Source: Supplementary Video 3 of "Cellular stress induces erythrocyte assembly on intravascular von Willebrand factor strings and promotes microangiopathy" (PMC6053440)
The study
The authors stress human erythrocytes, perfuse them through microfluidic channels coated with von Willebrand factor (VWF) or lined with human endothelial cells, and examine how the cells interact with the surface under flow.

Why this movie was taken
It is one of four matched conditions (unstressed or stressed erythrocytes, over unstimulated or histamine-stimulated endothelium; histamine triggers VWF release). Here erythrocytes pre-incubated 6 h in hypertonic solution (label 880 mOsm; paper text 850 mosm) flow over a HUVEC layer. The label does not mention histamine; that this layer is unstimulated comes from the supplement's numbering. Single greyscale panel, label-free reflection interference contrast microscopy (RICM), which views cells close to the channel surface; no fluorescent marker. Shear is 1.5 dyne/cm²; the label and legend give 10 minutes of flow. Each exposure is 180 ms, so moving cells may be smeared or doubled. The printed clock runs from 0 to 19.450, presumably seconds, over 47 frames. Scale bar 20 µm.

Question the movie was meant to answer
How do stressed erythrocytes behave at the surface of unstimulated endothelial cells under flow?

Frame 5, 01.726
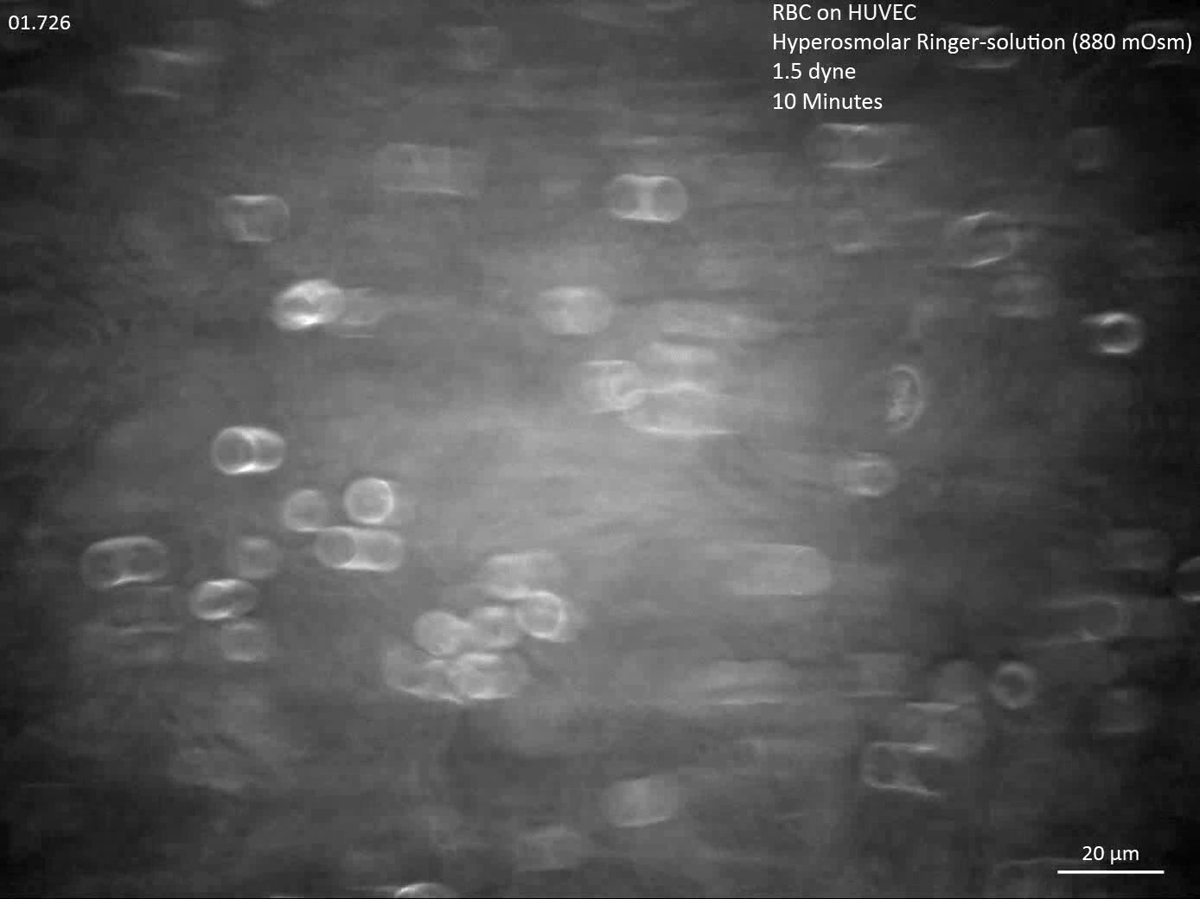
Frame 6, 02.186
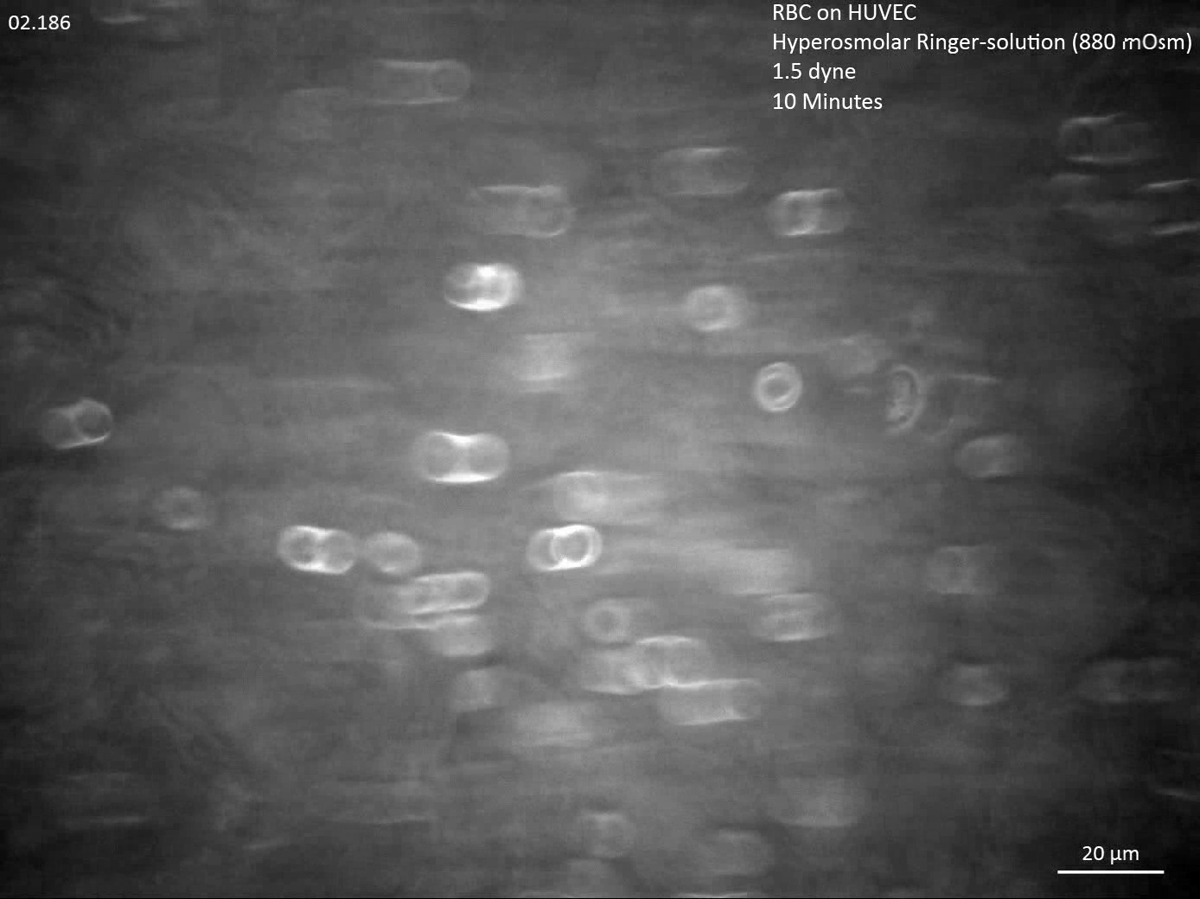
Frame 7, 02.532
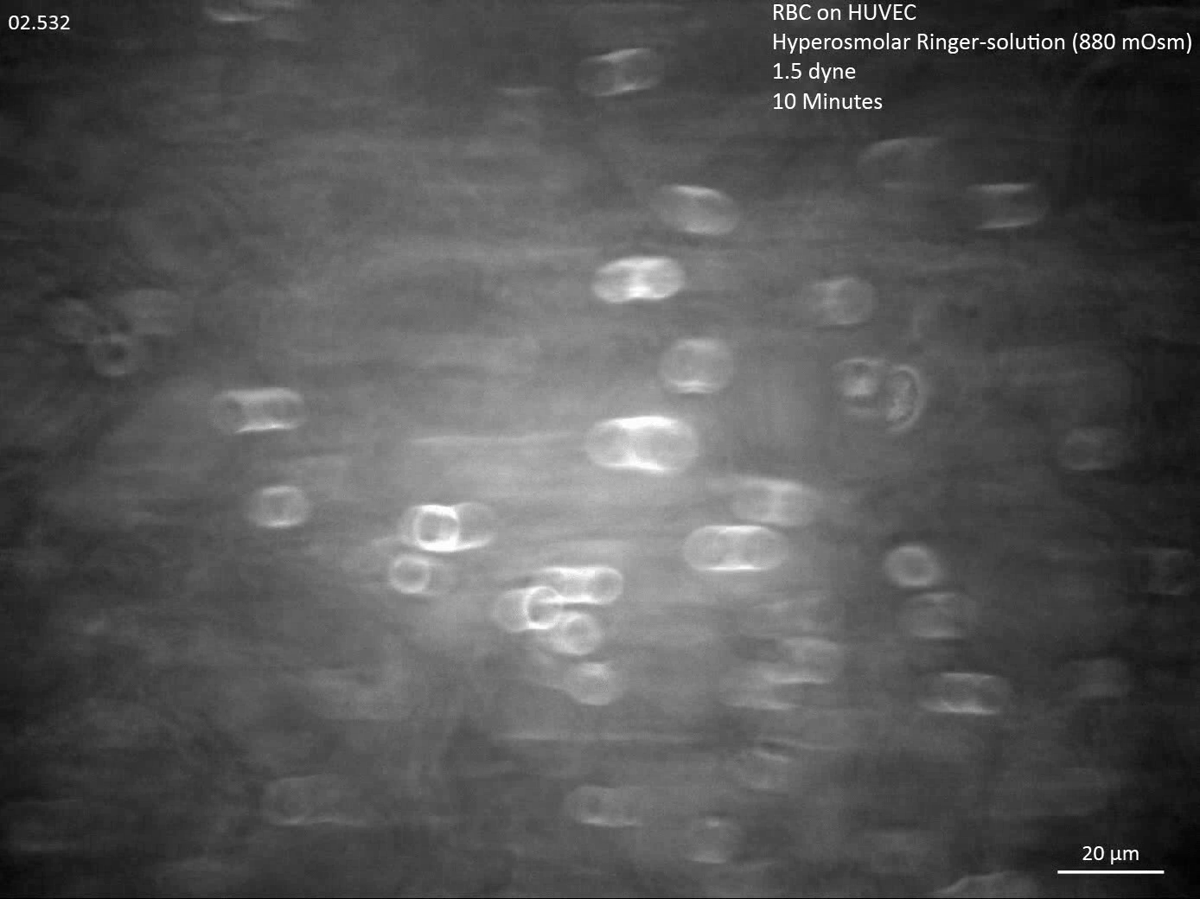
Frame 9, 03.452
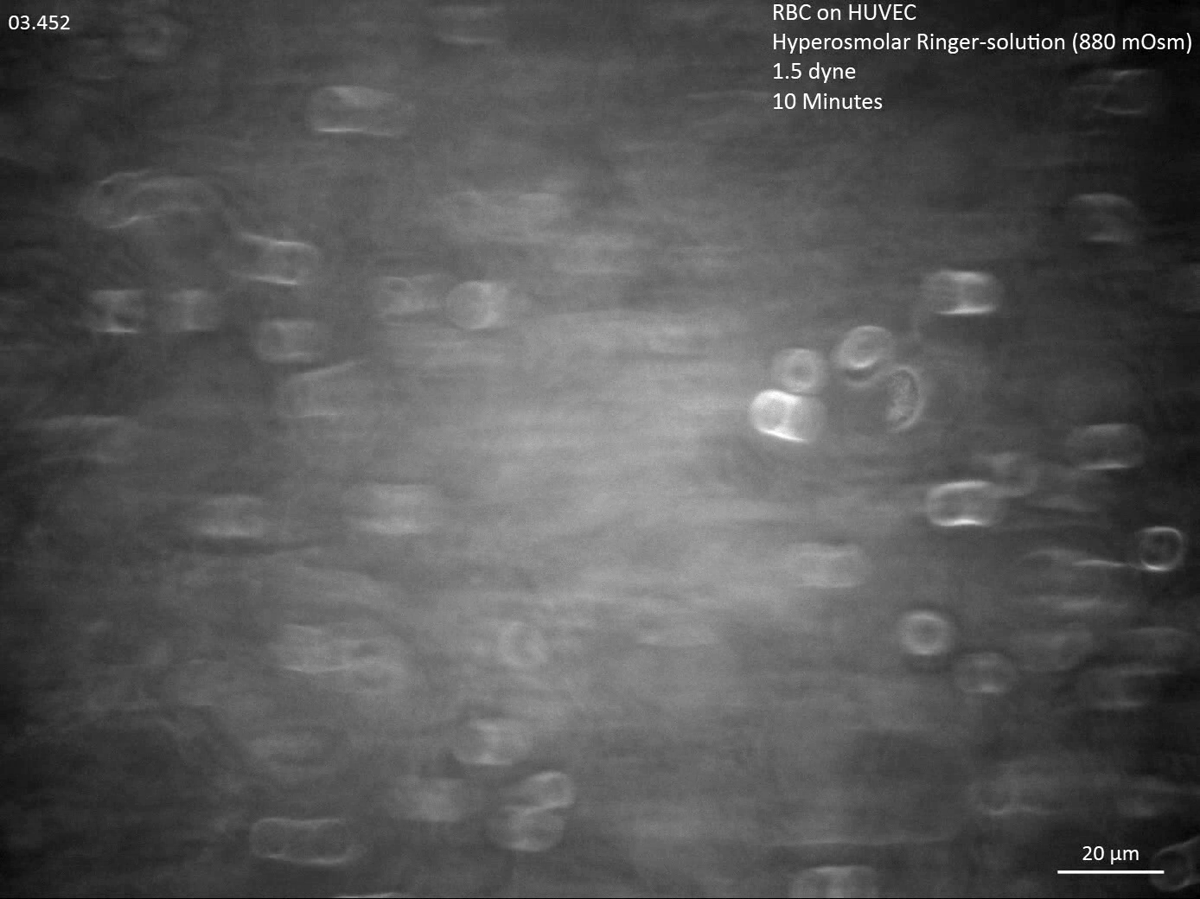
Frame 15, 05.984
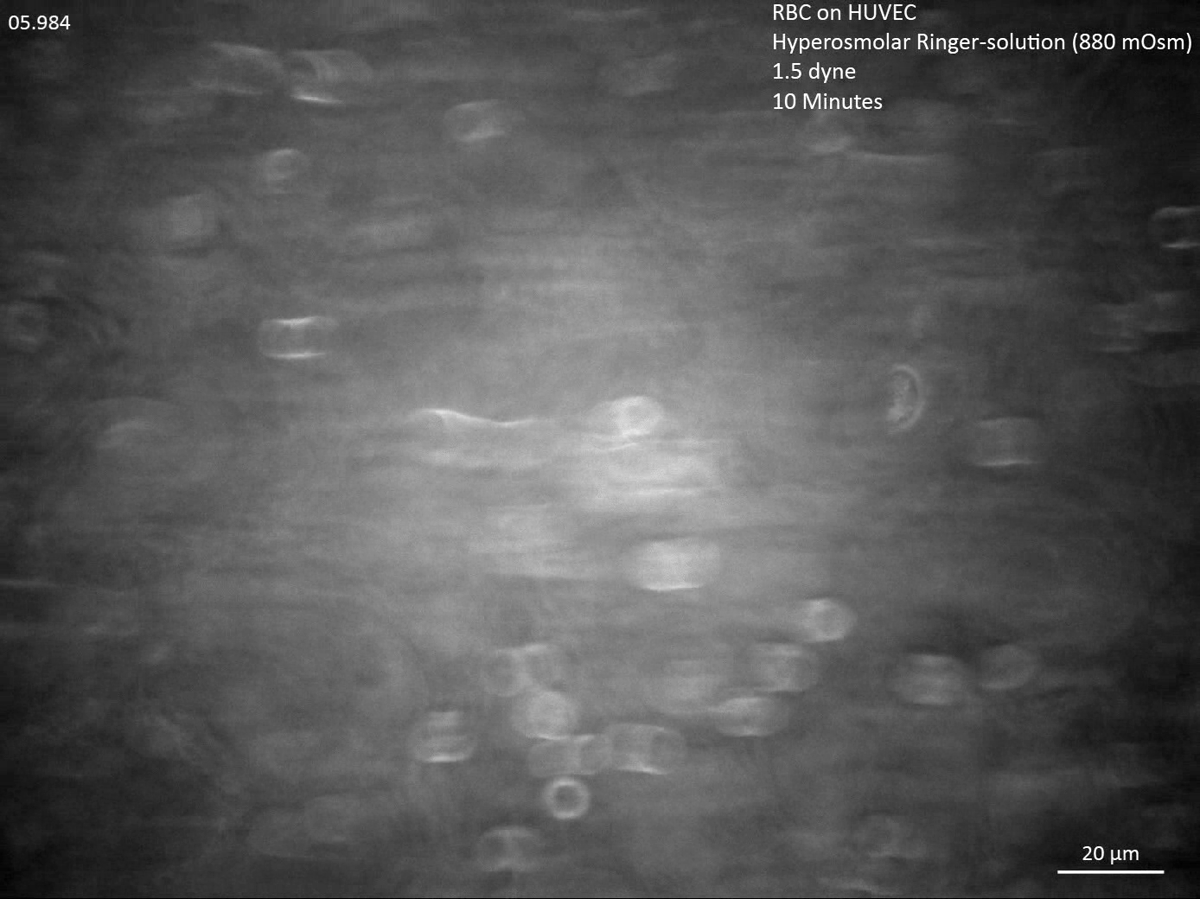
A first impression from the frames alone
Different erythrocytes stop repeatedly on one short line of the monolayer and are released. Frames: crisp, little-smeared rings recur at nearly the same distance along the flow (frames 2-3, 12, 22, 30, 34-35, 44 and 46 among others), spread only several micrometres across it. The site empties in between, and frames 34 and 44 show a crisp ring with a blurred copy just downstream, as if the cell let go during the exposure. Moving cells do not bunch at this position. Inference: a fixed feature of the endothelium, such as a raised border, a pocket or a strip of ligand (basal VWF, CXCL16), catches cells for less than about half a second. A sharp along-flow limit with wider cross-flow spread suggests an edge rather than a single bond. The background predicts adhesion set by stress and stimulation, not by a micrometre-scale address.

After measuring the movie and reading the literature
Stressed red cells pause at one fixed line
In one 19-second movie, stressed red blood cells flowing over a resting endothelial layer were briefly halted on seven separate occasions at the same line, about 6 µm long and lying across the flow, which was empty in between.

What is missing comes first. The cause could not be tested: there is no height map, stain, flow reversal or inert-bead run, and the unstressed movies have almost no near-wall cells. The one ligand test, heparin in Video 6, showed no recurrence above its null, nor did its control panel.

The observation itself is solid. Stressed red cells stream left to right over a resting endothelial layer. Near the lower right they stop again and again on one line: 10 of 47 frames, in 7 episodes separated by empty frames. A ring detector run over the whole field without being told where to look put 7 of its top 30 detections there, at x = 980 with SD 2 px (0.4 µm), spread 6.4 µm across the flow. Redrawing positions from moving cells never gave such a cluster (0 of 1000, 0 of 3000). The other 23 sharpest rings lie elsewhere, and some smeared cells cross the line, so it is a favoured place rather than the only one.

These look like real pauses. Typical traffic moves about 90 µm/s, which would smear a cell about 16 µm in one exposure, and focus cannot remove that. Frames 34 and 44 show a ring with a fainter downstream copy, as in a release; frame 3 looks like an arrival. Pauses probably last a few tenths of a second, but the frame interval hides their length.

The line sits on a dark stripe just upstream of a rounded endothelial feature (by eye). I slightly favour relief, a border valley or raised cell body, over a local adhesive strip; both are inference.

Support elsewhere is limited. Two weaker sites recur in this movie. In the histamine-treated layer of Video 4, rings creep along a line at 51 degrees to the flow, 23 detections in 19 of 47 frames, in a box chosen by eye; a VWF strand could do that.

The paper says its movies show transient or firm adhesion, yet that no adhesion was detected on non-stimulated endothelium, citing counts on VWF strings. Brief stops could escape such counts, so this is no contradiction. Figs 1 and 3, the text read and the supplement legends do not report stop positions. The nearest opened papers are the source itself and PMC5332109; searches found no repeated-address capture of erythrocytes, mostly from abstracts.

Conclusion: recurrent stopping at one address on one layer is shown. A fixed surface feature is likely. Its nature, its dependence on stress, and its generality are untested.

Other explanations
1. Local ligand patch (basal VWF, CXCL16) at a border, 0.35. For: stressed cells expose PS; Fig 1E shows a few unstimulated views with 1-3 cells on VWF. Against: the text says no adhesion on non-stimulated cells; a flow-aligned string would not make a line across the flow. Heparin panel of Video 6: rings recur on a transverse column (x 278, frames 44, 159, 170, 185, 227), but the panel maximum of 8 episodes is ordinary for its null (mean 7.2, max 14), so it supports neither side.
2. Debris or a small fixed object acting as a post, 0.1. Not excluded; a 6 µm line fits one particle less well.
3. Local focus making transits look sharp, 0.03. Against: focus cannot remove motion smear; neighbours in the same crop are smeared.
4. Chance or traffic bunching, 0.03. Against: 0/1000 and 0/3000; only 2 of 600 weaker detections in the site box. The traffic proxy is imperfect.
5. One cell staying, 0.02. Against: empty frames separate 7 episodes and flow cannot bring a cell back. Within frames 2-3 and 33-35 identity is not proved.
6. Camera or compression artefact, 0.01. Against: y varies, releases are visible, no repeated frames, no such cluster at that pixel in Video 4.

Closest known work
PMC6053440 (source, opened) is nearest: it states transient interactions in this set of movies. What is left as new is only that stops recur at one address, across the flow, on a layer where it reports no adhesion. PMC5332109 (opened by keyword; hits were mostly references): calcium-loaded erythrocytes adhere to VWF under flow; no fixed site found in those passages. Abstracts only: PMC3577872, PS-exposing erythrocytes adhere to endothelium; PMC7066226 and PMC6269544, contact dynamics of infected erythrocytes; PMC8121105, T cells cross preferentially at junctions, a site preference in another cell and process.

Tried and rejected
First detector timed out. Videos 1-2 as negative controls: rejected, almost no near-surface cells; detections are mostly edge noise. Video 6 as a ligand test went against: maximum episodes 8 in heparin (null mean 7.2) and 10 in control (null mean 15.1), no excess in either; the null built on weak detections is itself clustered there. Dwell below the 0.42 s frame interval and the fraction of cells caught were not measured. The reader's "less than half a second" is an inference from visits seen in single frames.

